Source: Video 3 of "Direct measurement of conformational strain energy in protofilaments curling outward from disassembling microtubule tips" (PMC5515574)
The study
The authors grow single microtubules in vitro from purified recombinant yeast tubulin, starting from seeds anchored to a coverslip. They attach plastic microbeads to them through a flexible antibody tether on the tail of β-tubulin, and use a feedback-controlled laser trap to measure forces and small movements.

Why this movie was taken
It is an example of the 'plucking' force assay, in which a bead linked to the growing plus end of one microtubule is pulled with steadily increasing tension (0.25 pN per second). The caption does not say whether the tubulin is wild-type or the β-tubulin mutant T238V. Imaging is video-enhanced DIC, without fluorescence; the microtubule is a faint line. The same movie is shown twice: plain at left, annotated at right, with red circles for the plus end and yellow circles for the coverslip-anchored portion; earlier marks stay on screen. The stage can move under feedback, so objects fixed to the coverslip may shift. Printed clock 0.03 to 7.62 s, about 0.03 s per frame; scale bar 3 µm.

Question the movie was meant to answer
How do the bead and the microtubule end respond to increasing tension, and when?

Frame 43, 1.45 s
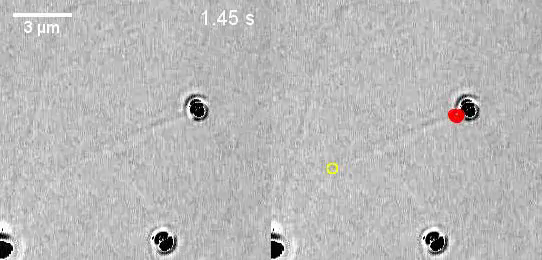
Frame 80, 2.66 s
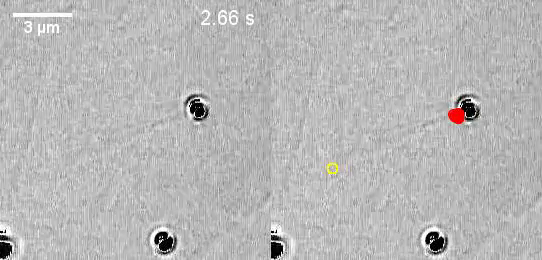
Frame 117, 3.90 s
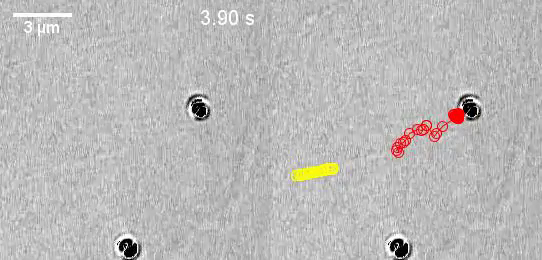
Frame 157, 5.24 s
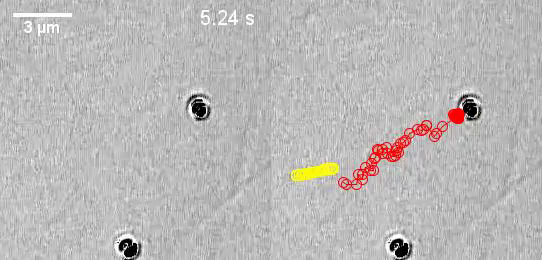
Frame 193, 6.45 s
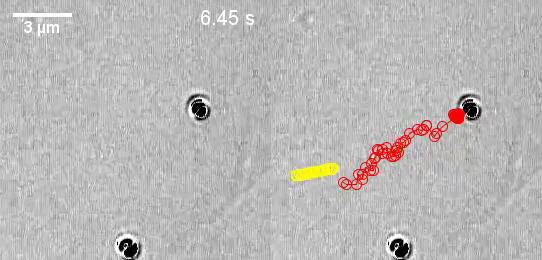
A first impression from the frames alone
Back-extrapolation puts the start of fast shortening nearer to release than half a second. Seen: marked length is about 6.7 µm under tension, about 6.3 µm at 3.4-3.5 s and 5.2 µm at 3.90 s, then falls at roughly 2.5 µm/s to 2.4 µm by 5.04 s. Inference: running that slope back to 6.7 µm gives an onset near 3.3 s, about 0.3-0.4 s after release and not 0.5 s. The tip trace is unreliable just after release, so slower loss from the moment of release is also allowed. A short lag would suit cap erosion or cap damage triggered by the pull, and makes an unrelated catastrophe less likely, although one event cannot prove it.

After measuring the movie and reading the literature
Plucked microtubule reaches full shrinking speed promptly
In the one pluck filmed, the freed microtubule tip was shrinking at full speed by about half a second after the bead tore off; a line drawn backwards suggests an earlier start, but the measured lengths bend away from that line, so the earlier start is not shown.

A bead was pulled off the growing end of one microtubule, and the first reader argued from the authors' marks that fast shrinkage began 0.3-0.4 s after release, not half a second. The result that counts against this comes first. That argument needs a single straight shrinkage line reaching back to the starting length. When tested, the lengths bend: 4 of 4 marks at 3.36-3.49 s fall 0.15-0.36 µm below the extended line, and a flat stretch followed by a line fits better, with a break at 3.52 s (3.46-3.58) in the marks and 3.42-3.50 s in raw tracking with 4 of 4 averaging windows. Full-speed shrinkage is thus best placed 0.5-0.65 s after release. The support is moderate: the bend in the marks leans on a few hand-placed points, and fixed starting lengths with an earlier onset fit the raw data only slightly worse.

What stands is the description. Release is sharp, at 2.90-2.93 s, when the bead jumps 0.1 µm and the stage runs off. After correcting for stage motion, marks and raw images agree on 6.2-6.4 µm at 3.4-3.5 s and about 5.1-5.2 µm at 3.9 s, with a fast slope of about 2.1-2.5 µm/s. That is near wild-type speed and unlike the mutant.

The first 0.4 s is effectively blind. The tip is hidden by the bead before release and loses contrast after it; the authors left frames 92-100 unmarked, and their first three marks are shorter than later ones. Injected lines with fading contrast and swinging read 19-37 px short. The 0.3-0.7 µm missing by 3.4 s may be slow loss, or tilt and defocus. A constant loss from release fits the marks poorly, although one raw likelihood fit allowed it.

The cause is untested in this clip. The paper already explains it: detachment was followed at once by disassembly in 43 of 57 cases, taken to show that tubulin was pulled off, and Figure 8c shows this movie. 'Immediate' was scored by eye, so half a second is compatible with it. Published washout delays of 3.5-7.3 s make passive erosion of a whole cap less likely, with the caution that tubulin and conditions differ.

This is 1 of 1 pluck movie; 0 of 2 other movies contains a pluck. A useful test would be lags over many plucks with the tip in focus, beside laser-cut ends.

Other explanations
1. Full speed from 0.2-0.4 s after release (the first reader's claim). FOR: straight lines extrapolate there; fixed starting length 6.7-6.9 µm gives 3.18-3.28 s (marks) and 3.10-3.32 s (raw). AGAINST: measured lengths at 3.36-3.49 s are below that line in 4 of 4 marks, and broken lines fit better. About 25%.
2. Constant loss from release, no lag. FOR: the global raw likelihood scored best with 7.0 µm, 2.0 µm/s, onset 2.95 s, and the free bootstrap spans 2.95-3.48 s. AGAINST: on the marks it fits far worse (RSS 3.13, 2.01, 1.19 for 6.7, 6.9, 7.1 µm, against about 0.43 with a lag). About 8%; with the best explanation these exhaust the timing readings.
3. Within the best explanation, slow loss versus pure tilt or defocus cannot be told apart.
Cause, separately: coincidental catastrophe. AGAINST: 43 of 57 in the paper. One clip cannot exclude it; about 5%. Passive erosion of an intact cap: less likely, since published washout delays average 3.5-7.3 s, but in different tubulin and conditions.

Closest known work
Nearest: PMC5515574 (source, opened): same event, reported as immediate disassembly. Left as new: only a number for the timing in one movie. PMC4829430 (opened in passages): delay from tubulin washout to catastrophe, mean 7.3 s, 3.5 s with Mal3; passive cap loss, no force. PMC9799970 (opened in passages): same assay family, cap trimmed by laser scissors to start disassembly; no plucking timing in the passages read. PMC9233703 (opened in passages): pulling tubulin from the wall, about 30 pN, without immediate depolymerisation. PMC4728127 (opened in passages): T238A mutant slows shrinkage and catastrophe; no plucking.

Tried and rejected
My own first conclusion, that onset was 0.1-0.4 s after release and that half a second or more was unlikely, was withdrawn after the straight-line assumption was tested. High-gain single frames showed nothing useful. A line through 2.94-3.6 s alone gave -0.27 [-2.13, 4.17] µm/s, no information. Some windows misfit (4.41 µm at 3.16 s, 2.05 at 4.62 s; 4.87 at 3.28 s in two-frame windows). On blank frames the fit still returns a length, with gain 3,600-12,500, as high as real windows after about 4.5 s (3,300-9,100), so late raw lengths are not trustworthy and the late slope rests on the authors' marks. Video 1 and 2 kymographs gave no measured lag and are not used as a control. Tests that could not be run: lag over many plucks, spontaneous catastrophe rate in the same chamber, and true 3D length.

